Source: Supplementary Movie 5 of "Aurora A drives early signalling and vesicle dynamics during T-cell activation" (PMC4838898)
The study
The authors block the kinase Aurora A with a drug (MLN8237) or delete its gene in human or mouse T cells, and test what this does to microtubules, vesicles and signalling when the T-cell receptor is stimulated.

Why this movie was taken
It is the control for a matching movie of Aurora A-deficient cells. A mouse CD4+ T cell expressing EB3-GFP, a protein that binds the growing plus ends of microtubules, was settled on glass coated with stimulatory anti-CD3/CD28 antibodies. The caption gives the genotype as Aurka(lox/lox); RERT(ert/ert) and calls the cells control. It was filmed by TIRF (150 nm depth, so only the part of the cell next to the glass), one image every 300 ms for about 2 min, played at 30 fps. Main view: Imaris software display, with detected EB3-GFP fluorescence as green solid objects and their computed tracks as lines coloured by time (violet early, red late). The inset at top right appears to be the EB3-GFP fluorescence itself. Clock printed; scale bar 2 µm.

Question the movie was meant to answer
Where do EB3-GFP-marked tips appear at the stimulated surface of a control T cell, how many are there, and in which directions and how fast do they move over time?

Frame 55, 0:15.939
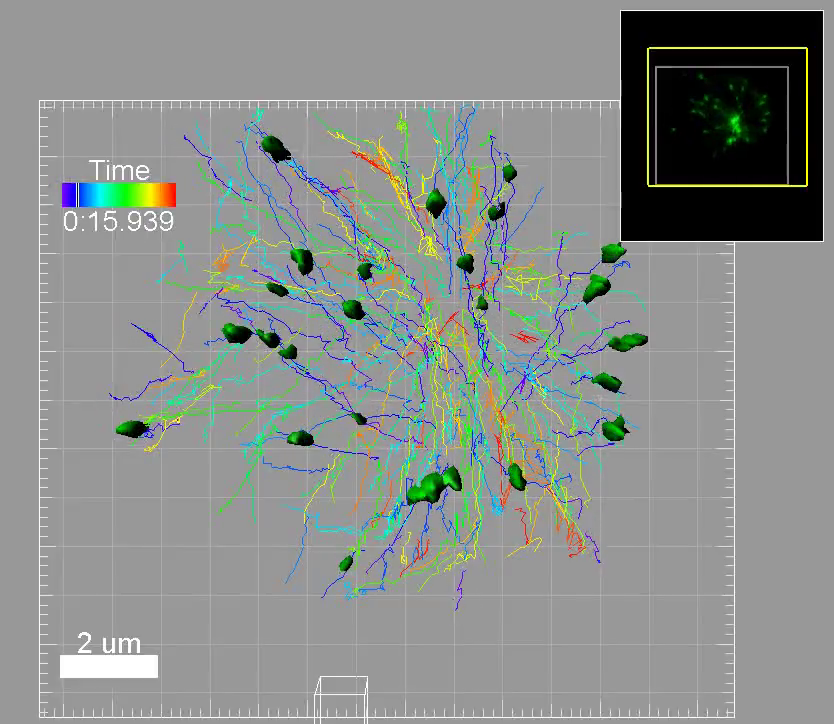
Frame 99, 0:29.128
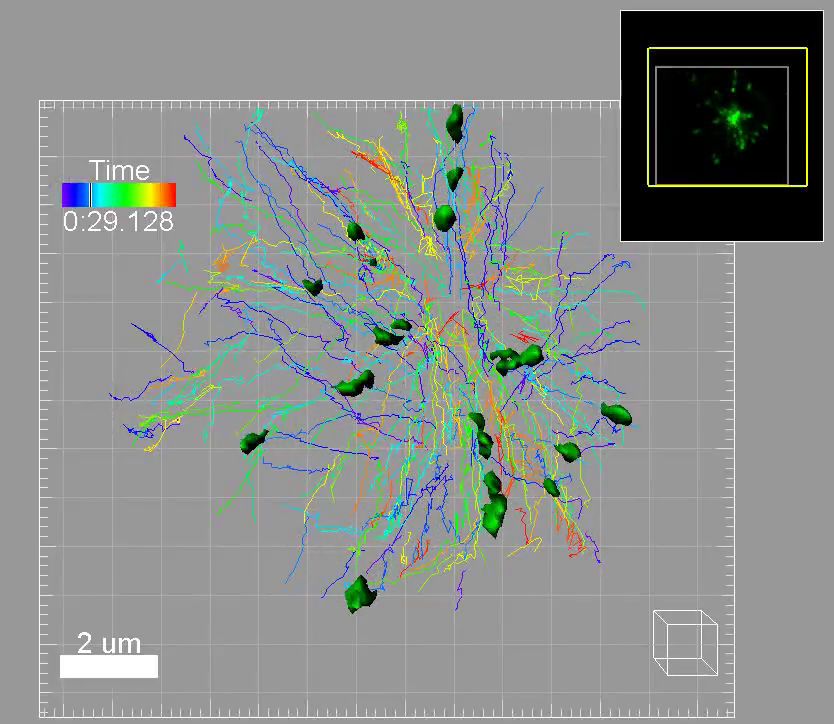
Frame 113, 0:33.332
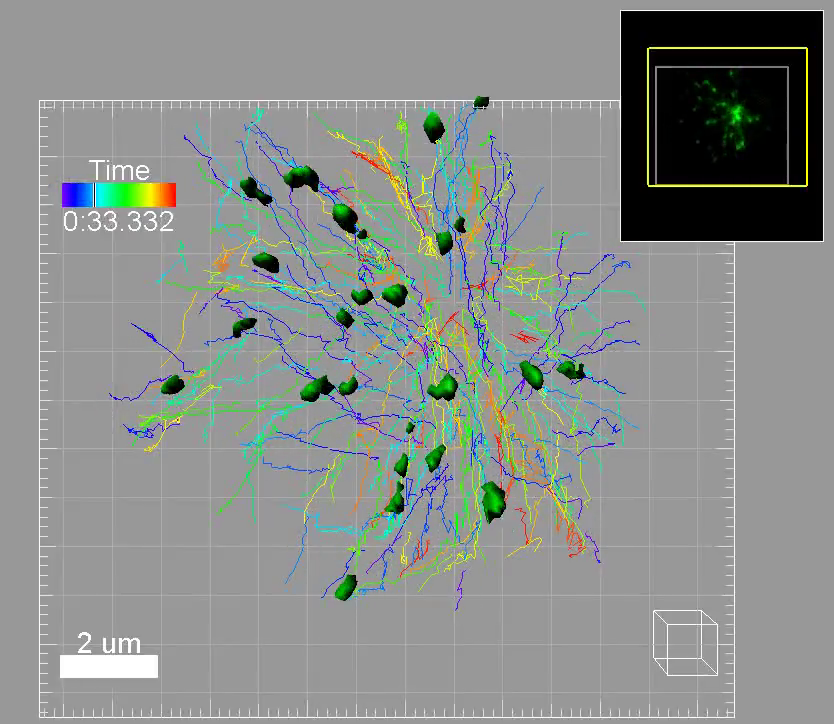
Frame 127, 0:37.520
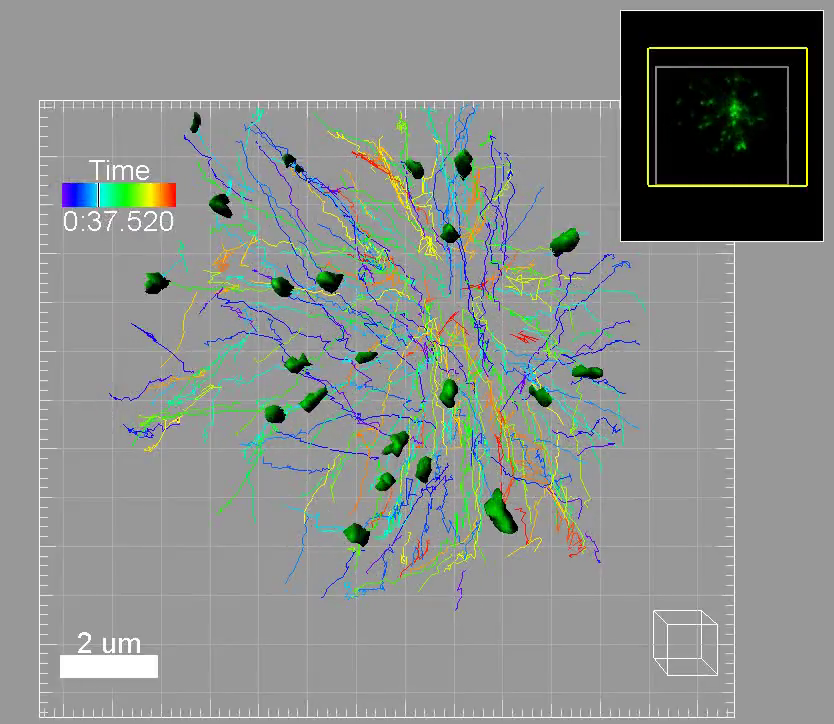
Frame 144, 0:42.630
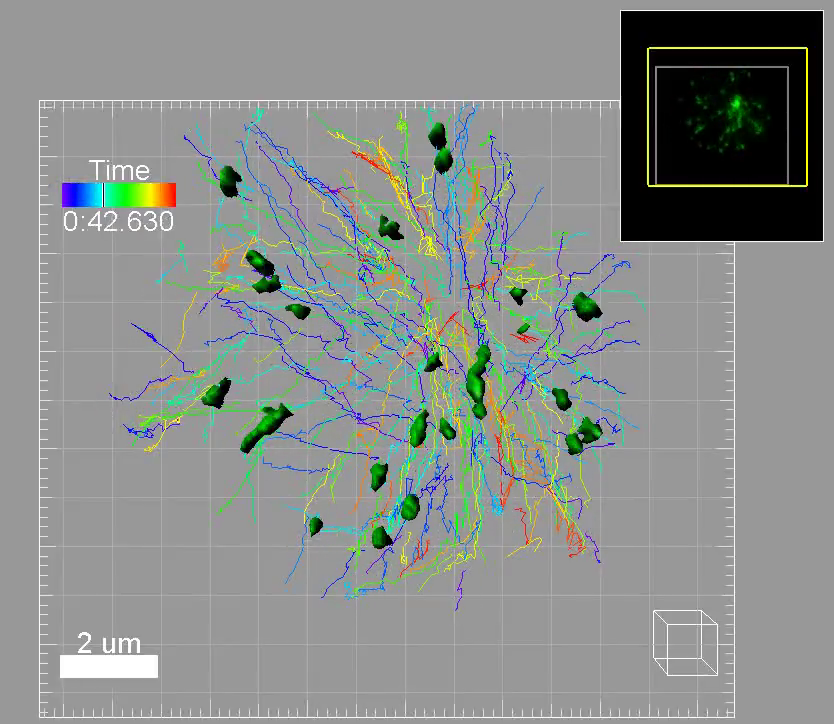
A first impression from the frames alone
The hub of the microtubule array crosses the contact and partly returns. Seen: the focus is still until about 0:12, reaches about 2.7 µm from its start by 0:42 and about 4 µm by 1:15, then comes back to about 2.9 µm by 1:29, while the footprint of puncta stays in place. Ends keep growing away from wherever the focus is. Known: T-cell receptor stimulation draws the centrosome to the contact, where it is usually pictured as docked. Inference: the focus is the centrosome, still mobile after arrival, perhaps hunting between competing pulls. A moving hub also biases any directionality score measured from a fixed centre.

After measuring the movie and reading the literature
Microtubule hub roams across a T cell's contact
In one control T cell spread on a stimulating surface, the point from which microtubules radiate moved about 4 µm across the contact in just over a minute and came part of the way back, while the area covered by microtubule ends stayed in place.

What could not be tested comes first. No movie here carries a centriole, nuclear or membrane marker, motors were not blocked, and there is one control CD4+ cell by TIRF. The movement is therefore shown in one cell, and its cause is inferred.

When a T cell meets a stimulating surface, its centrosome comes to the contact and microtubules radiate from it. In this cell the bright EB3-GFP hub is still for about 12 s, then moves 2.9 µm from its start by 0:42 and 4.3 µm by 1:15, returns to 3.1 µm by 1:29 and ends at 2.7 µm. The reader's numbers are right within about 0.3 µm.

The motion belongs to the array, not the microscope. The inset frame is fixed, and the hull of EB3 puncta shifts 0.3-0.6 µm without trend until most signal has faded, when it shifts 0.8-1.2. The point from which tracked objects diverge moves 3.5 µm the same way and follows the hub with r = 0.97 along the axis of motion. In 2 of 10 windows, however, a moving centre describes directions no better than a fixed one. The hub starts 1.8 µm to one side of the footprint centre and reaches 2.1 µm to the other, in a footprint about 8.8 µm wide.

The best reading is a centrosome sliding in the plane of the contact under unbalanced pulls. Recording began 3 min after plating, so the first half may be late centring, followed by overshoot. Rotation of the cell body over a fixed adhesion remains possible. 'Hunting' claims too much for one excursion.

It does not repeat at this size: 0 of 2 other usable TIRF hubs (Jurkat control 1.4 µm in any 120 s; Aurora A-deficient CD4+ about 1 µm) and 0 of 4 confocal CD4+ cells, whose hubs range over 0.15-0.33 of a diameter in 65 s. The widest is a deficient cell, while the TIRF deficient cell is the stillest, so no link to Aurora A can be claimed.

The passages read do not describe lateral movement. Fig. 3f, apparently this cell, shows the hub as a smear in a sharp footprint. Fig. 2 and Supplementary Fig. 2 plot only distance to the contact. PMC2603019 cites large centrosome fluctuations in killer T cells and models overshoot and return, period near 15-20 s; in Jurkat cells 14% of untreated centrosomes lie near the contact margin. What is left as new is one slow, large excursion in one CD4+ cell.

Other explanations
1. Stage drift or panning display, about 2%: frame fixed, hull shifts 0.3-0.6 µm without trend while the hub moves 4.3. 2. Cell body and nucleus rotating or rocking above a fixed adhesion and carrying the centrosome, about 20%: untestable without a nuclear or bright-field channel; favoured by the cell being only minutes old. 3. Tilt changing which part of the array lies within 150 nm, about 8%: against it, tracks away from the spot re-aim at the new origin, r = 0.97 in y. 4. Late centring during spreading instead of wandering of a settled hub, about 45% for the first 36 s or so; it does not by itself explain the further 2 µm beyond the footprint centre, and is compatible with the best explanation. 5. Two foci or hopping of the brightest spot, about 3%: the kymograph line is continuous.

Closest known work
Nearest, PMC2603019 (opened), Kim & Maly 2009: says large fluctuations of the centrosome next to the interface were observed in killer T cells (citing Kuhn & Poenie 2002, not opened), and models dynein pulling that makes the centrosome pass the centre, overshoot and reverse parallel to the synapse, period near 15-20 s. Same: lateral overshoot and return within one contact. Differs: killer cells with targets and a model; here a CD4+ cell on glass, EB3 TIRF, one slower (over 1 min) excursion. Left as new: only that slow, large single excursion, in one cell. PMC2586653 (opened): Jurkat on a TCR-binding surface, 13.7% of untreated centrosomes within 2 µm of the contact margin; off-centre position is ordinary, but no tracking. PMC7817182 (opened): KIF21B and centrosome polarisation; no lateral wandering in passages read. PMC3459186 (opened): review; T-cell response called faster and less stable than in fibroblasts.

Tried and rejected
Drift, panning and frame movement; hopping of the brightest spot. The first crop cut off the top of the field and was redone; the footprint still nears the top of the display box, so its upper edge may be slightly cut, although Fig. 3f shows a dark margin. Scale-bar detection in the deficient movie was wrong (358 px) and replaced by the bar read from the frame sheet. Hub tracking in the inhibited Jurkat movie failed: the maximum jumps. A link between Aurora A and hub mobility was rejected: one cell per condition; TIRF (deficient cell stiller) and confocal (deficient cell most mobile) disagree. Sustained oscillation rejected: no period can be drawn from one excursion.

